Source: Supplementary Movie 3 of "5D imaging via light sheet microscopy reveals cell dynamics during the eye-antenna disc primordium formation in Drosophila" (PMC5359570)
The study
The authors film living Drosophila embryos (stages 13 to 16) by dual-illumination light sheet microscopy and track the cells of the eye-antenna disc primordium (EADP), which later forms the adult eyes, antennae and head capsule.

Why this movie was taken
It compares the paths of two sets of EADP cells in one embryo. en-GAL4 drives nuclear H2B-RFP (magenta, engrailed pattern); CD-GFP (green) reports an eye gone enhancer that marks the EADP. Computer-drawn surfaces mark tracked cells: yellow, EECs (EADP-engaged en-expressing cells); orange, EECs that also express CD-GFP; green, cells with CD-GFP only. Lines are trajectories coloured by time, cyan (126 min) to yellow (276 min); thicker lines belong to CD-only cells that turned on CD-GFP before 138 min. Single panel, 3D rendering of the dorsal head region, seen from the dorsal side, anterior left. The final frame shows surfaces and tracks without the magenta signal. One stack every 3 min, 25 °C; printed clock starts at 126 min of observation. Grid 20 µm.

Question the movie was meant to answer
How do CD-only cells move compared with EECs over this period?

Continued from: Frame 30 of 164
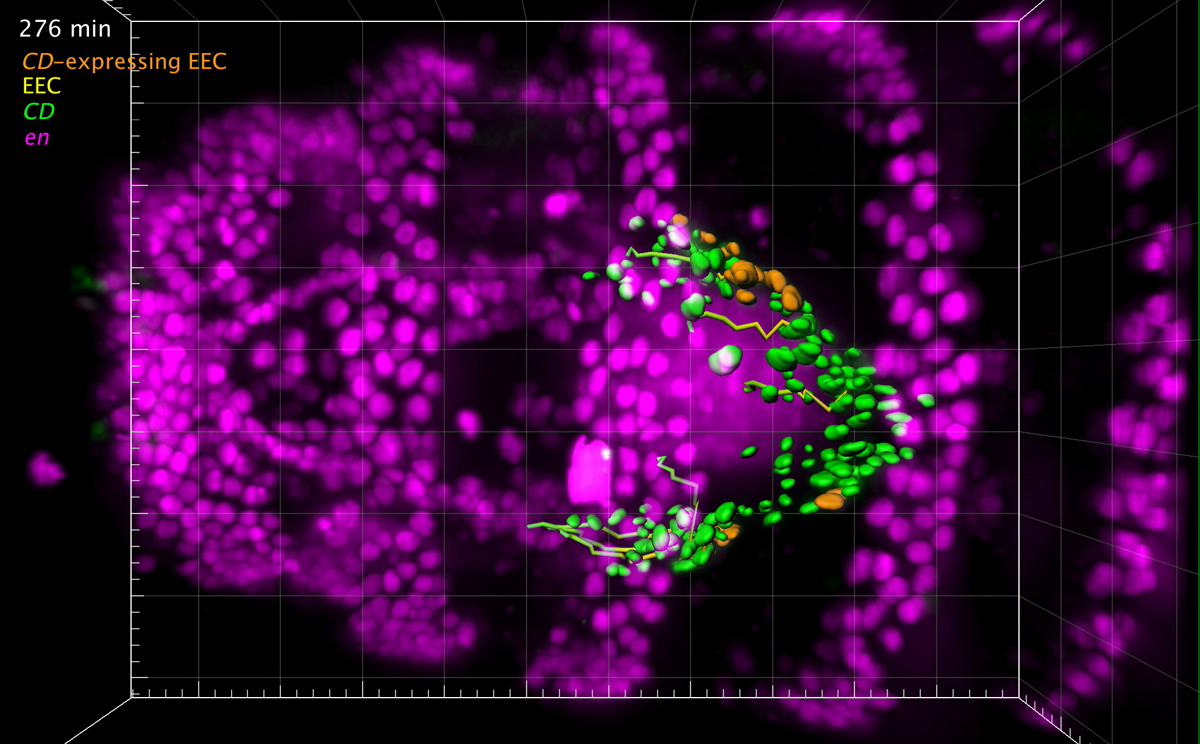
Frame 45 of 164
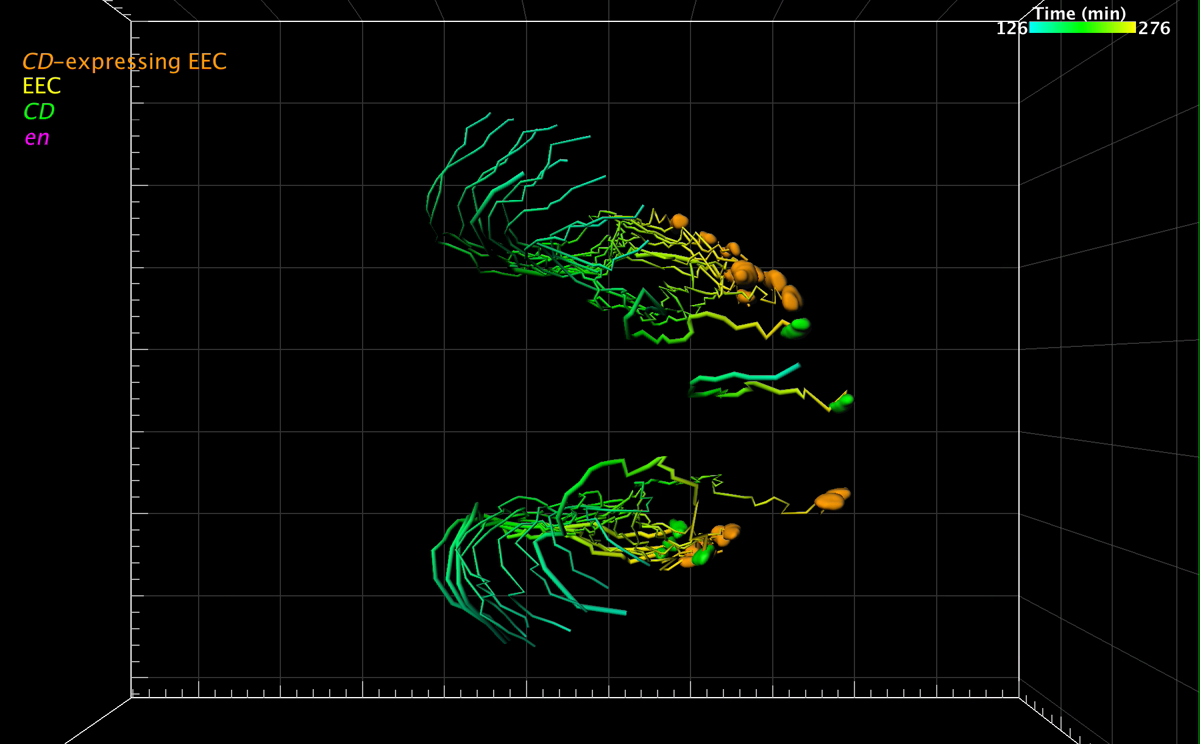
The system does not advance here: the clock stopped at 276 min and the tracks now show the whole history, so the missing CD-only cells are simply untracked, not lost. On both sides, EECs start laterally, move forward and sharply inward, then reverse and run roughly 50-60 µm backward in a shared stream. Most of the tracked CD-only cells that expressed CD early and started laterally trace the same hook beside the EECs. This supports one folding tissue carrying both populations, though co-movement alone does not prove coupling.

The lone medial CD-only cell skips the inward hook. It travels about 25 µm forward and then nearly 40 µm back, ending behind its start, so the populations share a reversal more than a route. Enhancer activity therefore does not dictate a path; starting position probably does.

The sheet also deforms. Two CD-expressing EECs end about 25 µm behind their companions; they were already the rearmost EECs of their file before most of this gap opened. One CD-only track detours medially before jumping outward, from cell rearrangement or a tracking error.

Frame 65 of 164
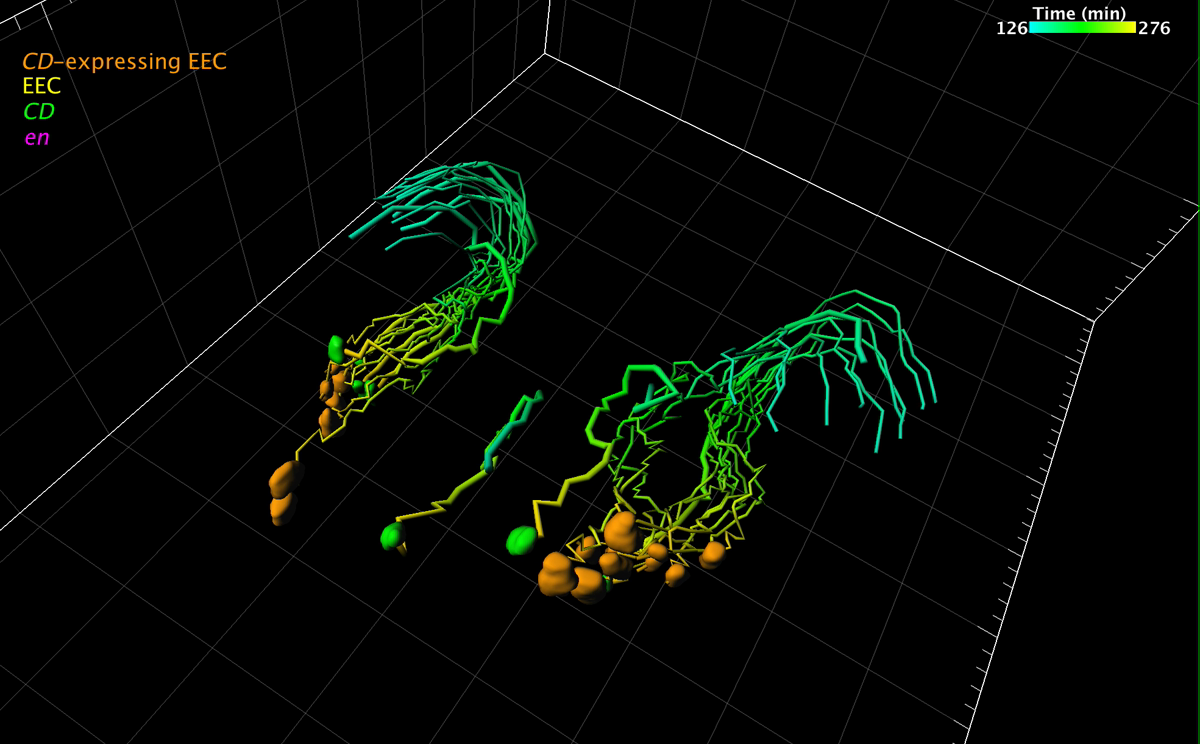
No development occurs here: the tracks still end at 276 min, and only the viewpoint tilts from dorsal to oblique. The new angle shows that EECs and lateral CD-only cells followed curved 3D paths, with both hooks keeping their arch. This fits a sheet first carried around the curved flank of the head, then drawn backward, probably inward, as head involution folds it in. Distances I read from the dorsal view are therefore minimum path lengths.

On one side the EEC stream opens into two strands, with medial CD-only cells beside the inner one, and both strands meet again at the rear. The sheet there is probably bent or spread across depths, although tracks alone cannot show a continuous epithelium.

The lone medial CD-only cell still runs forward and back without a lateral hook, so its different route is not an effect of projection. The trailing EEC also remains clearly separated, supporting real deformation within the EEC group.

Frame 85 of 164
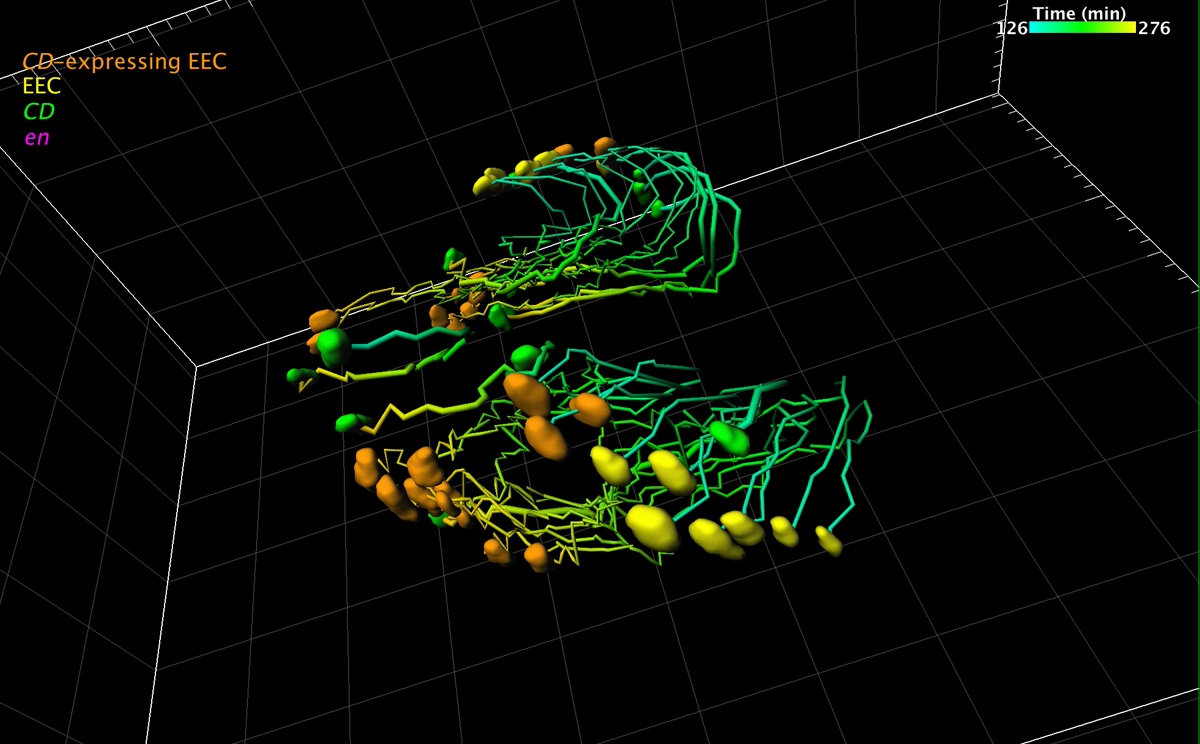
No new development occurs here: the tracks still cover 126-276 min, but starting cells are restored beside their endpoints and the view turns toward the side. The EADP's reversal now looks like a turn in depth. The lone medial CD-only cell, whose forward and return paths almost overlapped from above, returns along a clearly separate level. Its starting surface covered that return path in dorsal views, so the return is probably deeper. On the far side, EECs and lateral CD-only cells likewise round a front bend and come back beneath their starting level. This supports tissue rolling inward during head involution, with both populations turning under despite different starting positions.

The EECs begin mostly CD-negative and finish CD-positive, so they gain enhancer activity along the way. CD-positive EECs are among the restored starting cells on both sides, so activity had begun in both halves early. The restored CD-only cells do not share one time point: each sits where it first shows CD, between 126 and 138 min, so they mark onset positions and not a single snapshot.

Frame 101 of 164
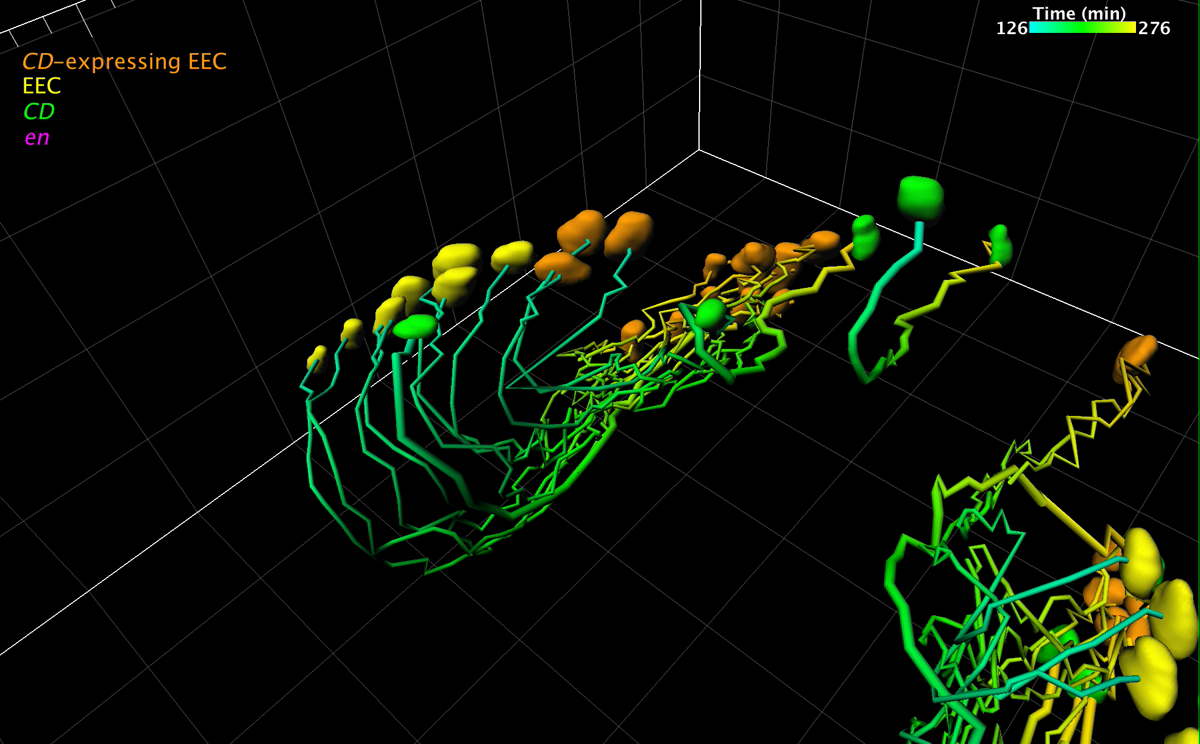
No development occurs here: the tracks still cover 126-276 min, and only the viewpoint turns, now looking along one half of the EADP. From here the EECs trace nested U-shaped paths, well spaced on the way in and bundled into a narrow stream on the way back. The outermost cells make the longest loops, while EECs nearer the midline, including those already CD-positive at the start, take shorter ones. A tissue rolling inward around a bend and narrowing would produce such graded paths, although tracks alone cannot prove that neighbours stay attached.

The lateral CD-only cell keeps close to adjacent EECs. The CD-only cell at the inner end of the row makes a tighter loop, partly because it was first detected at 138 min and its earlier path is missing, and the lone medial cell a narrow U of its own. All bend at roughly similar times, so the turn is shared while loop size probably depends on starting position rather than enhancer activity.

The trailing EECs of the other half have two entwined tracks, so two cells make the same move and a single tracking error is unlikely to explain it.

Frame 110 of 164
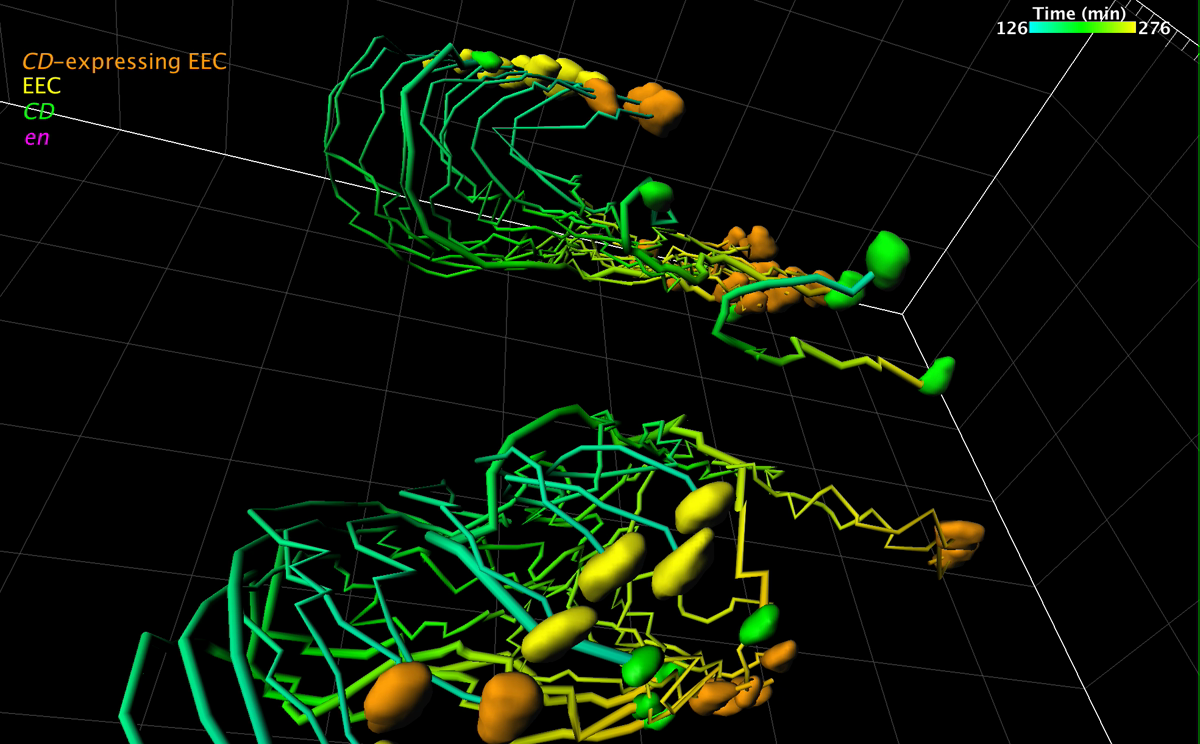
No development occurs here: the tracks still cover 126-276 min, but the turned view brings both halves of the EADP into sight together. In each half, EECs and neighbouring CD-only cells run forward on one level, round a front bend and return on another, so the turn is bilateral, as expected if head involution rolls the two flanks inward. The near half looks more tangled, partly because perspective enlarges it, so the sides cannot be ranked for order.

One early CD-only cell in the near half goes out among EECs, rounds the bend toward the midline and returns beside the trailing pair of EECs. Late on, its track breaks away outward in a long, straight step while those EECs continue rearward. The step, about 10 µm in 6 min, is only a little longer than others on these tracks, so real rearrangement is as plausible as a tracking swap. The authors' Supplementary Movie 5 shows two CD-only cells intermixing with the EECs of this embryo, so neighbours can change.

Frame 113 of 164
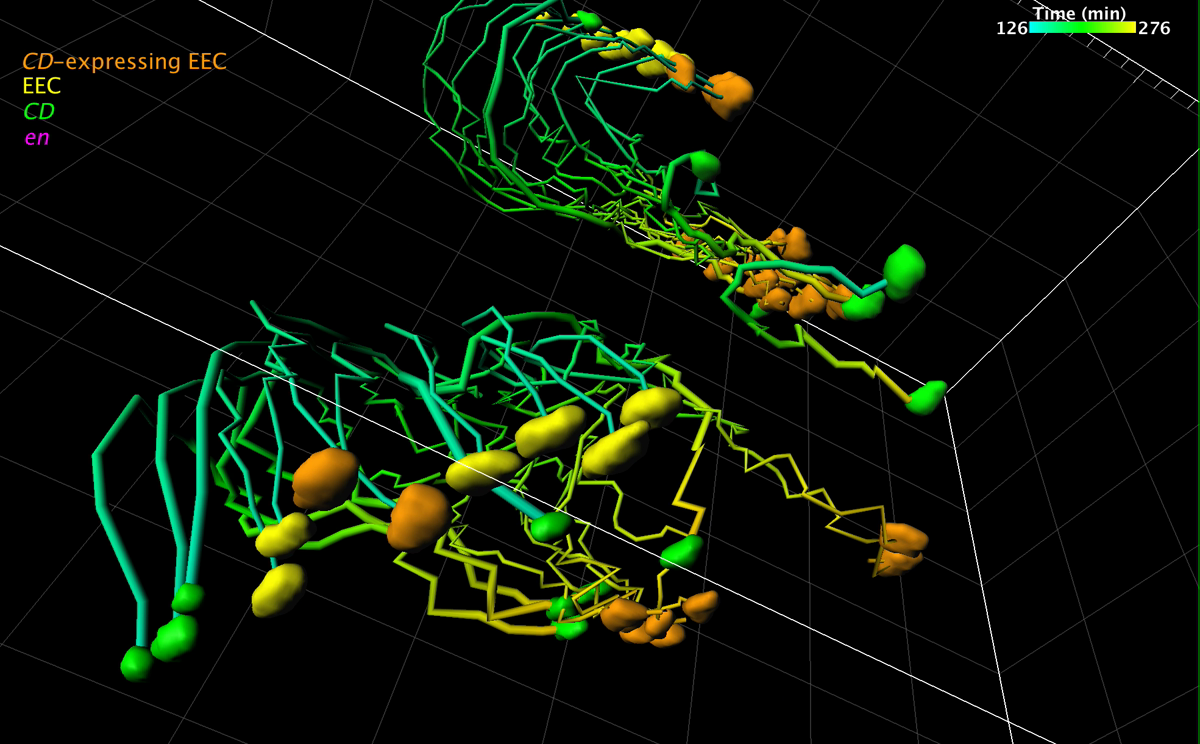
No development occurs here, since the tracks still cover 126-276 min, but the view now takes in the whole near half and shows that its tracked early CD-only cells start in two places. One begins at the flank of the EEC row, while three sit together just beyond the EECs, at the row's outer end. The other CD-only cells that lay among and at the inner end of this row at 126 min are not tracked, so these four represent only part of the early population. Thick tracks from the outer three sweep toward the front bend and merge with the EEC paths, and thick late tracks end at CD-only cells beside the CD-expressing EEC cluster. Cells from outside the row thus seem to be gathered into the same primordium, as expected if one involuting tissue carries both populations, with position rather than enhancer activity setting the route.

Early steps are long and straight while return steps are short and jagged, so inward travel was probably faster than the retreat, although perspective exaggerates the nearest steps.

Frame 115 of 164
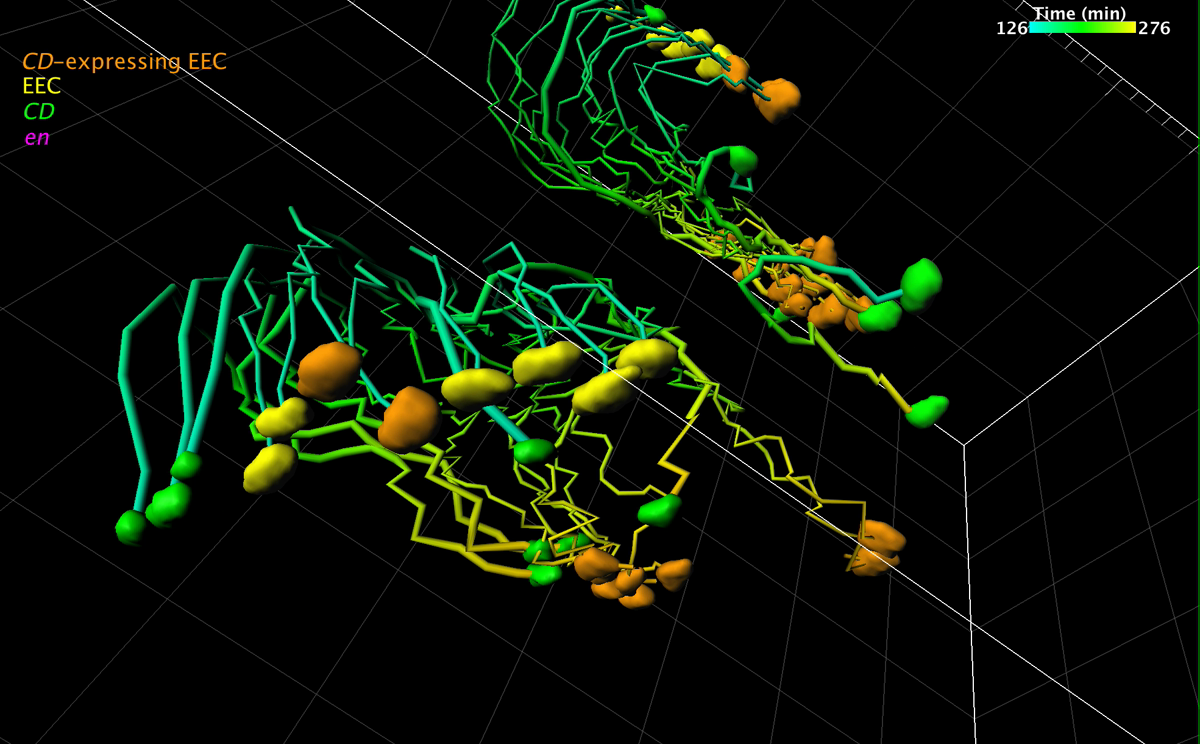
No development occurs here; the tracks still cover 126-276 min, and the small turn of view mainly separates the near half's outward and return paths. The thick late tracks of early CD-only cells now run as a loose, roughly parallel bundle along one edge of the return stream, ending just beside the main cluster of CD-expressing EECs. If these tracks belong to the three CD-only cells that start beyond the row's outer end, as seems likely, those cells stay at the edge of the EEC group through the turn. Kept neighbour order is what a folding sheet would produce, whereas independently migrating cells would more often mix, although crossing paths prevent me from following every cell.

The CD-only track that breaks from the trailing EECs shows a kink after its long step and seems to lead to a CD-only cell just outside the main cluster, so this cell has left its late EEC neighbours without merging into the other EECs; a tracking swap remains possible.

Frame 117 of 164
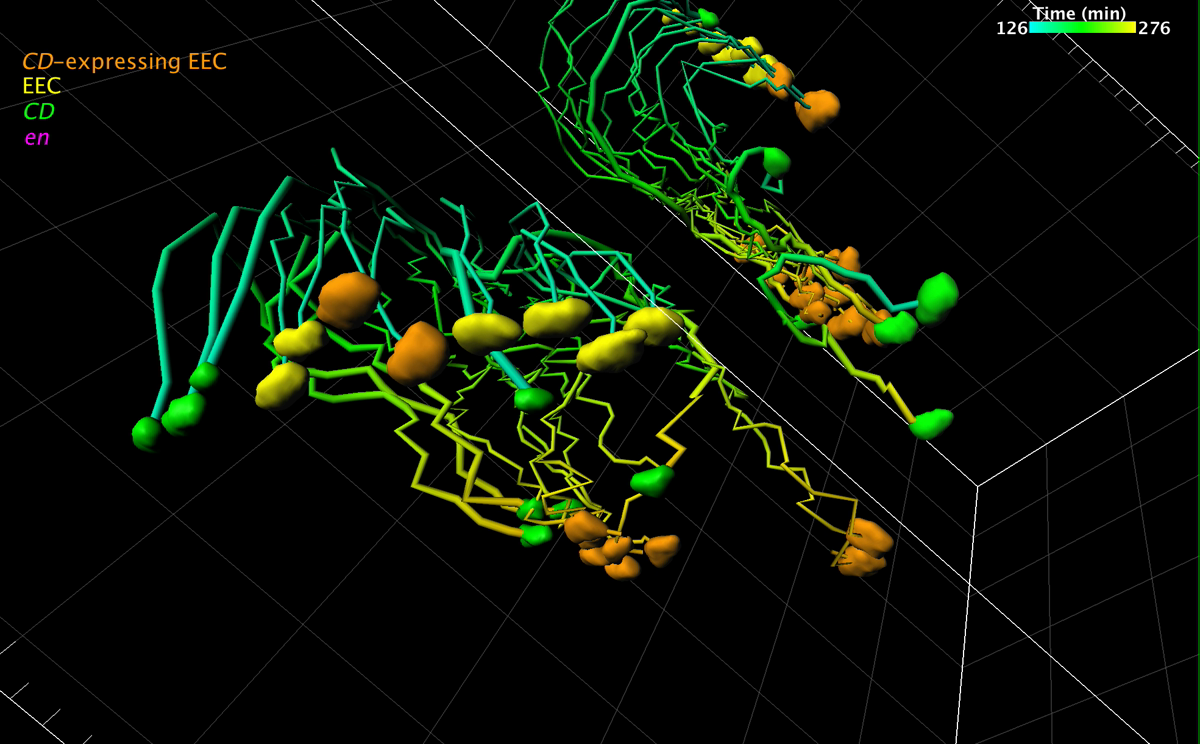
No development occurs here; the tracks still cover 126–276 min, and the view shifts only slightly, opening a little more space between the near half's starting row and its endpoints. Four early CD-only cells start and four finish, three beside the main EEC cluster and one just outside it. That match supports my tentative assignment of the thick bundle to the outer trio and of the long-step track to the cell that starts among the EECs.

Starting position would then largely predict final position, as expected if a folding tissue carries the cells. My note that the bundle keeps neighbour order was too strong, though: two of its tracks meet or cross near their ends, one after a sharp kink. Neighbours in the EADP therefore probably shift locally as the tissue compacts, unless projection or tracking error creates the crossing. All near-half EEC endpoints remain CD-positive, including those whose row began mostly CD-negative.

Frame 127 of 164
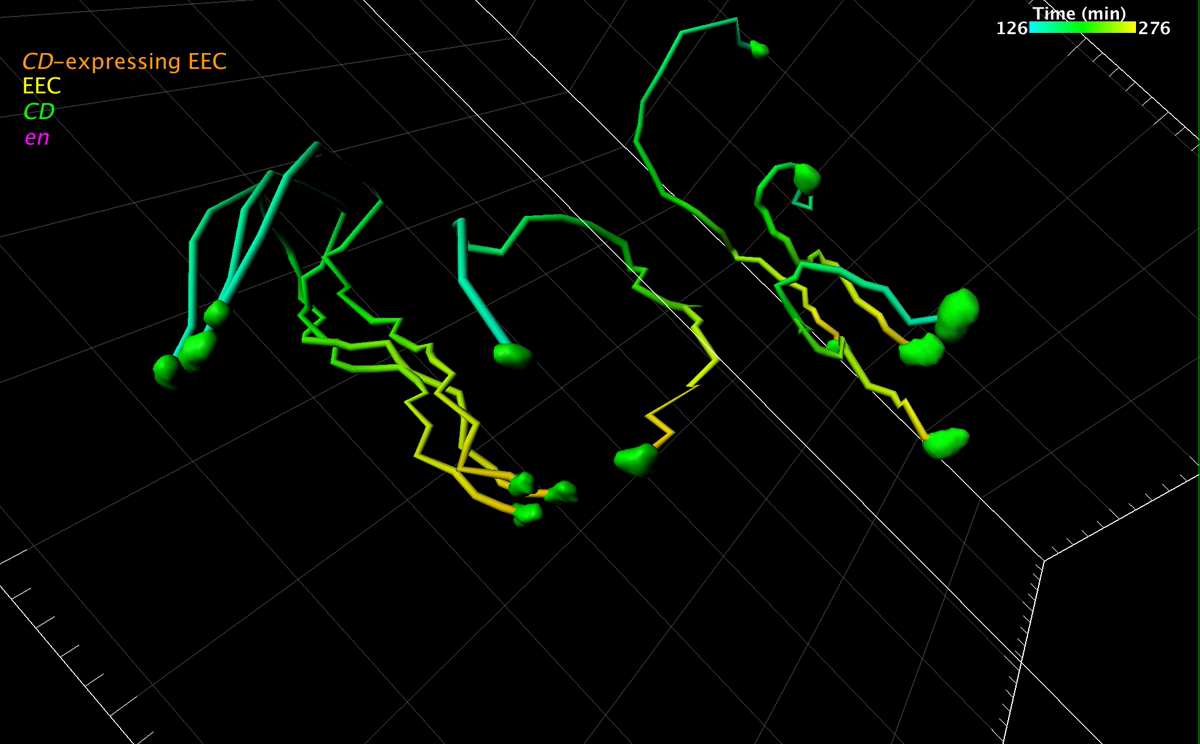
No development occurs here; the tracks still cover 126-276 min, but with the EECs hidden, the tracked early CD-only cells prove to share a turn without sharing one route. In the near half, the outer trio goes forward and returns as one bundle to three neighbouring endpoints. Their fourth companion, which starts beside the EECs, arches much farther toward the midline before cutting back outward. This firms up my earlier pairing of starts and ends, although the trio's tracks are too dim at the bend to match individual cells.

In the far half, a lateral cell makes a wide loop, while two medial cells make tighter ones; one of these is followed only from 138 min, so part of its inward path may be missing. Path shape therefore varies among cells with similarly early enhancer activity, which fits starting position within a folding tissue as the main determinant. The fourth cell's outward shift consists of several kinked steps, so local cell rearrangement is plausible, although a tracking swap is not excluded.

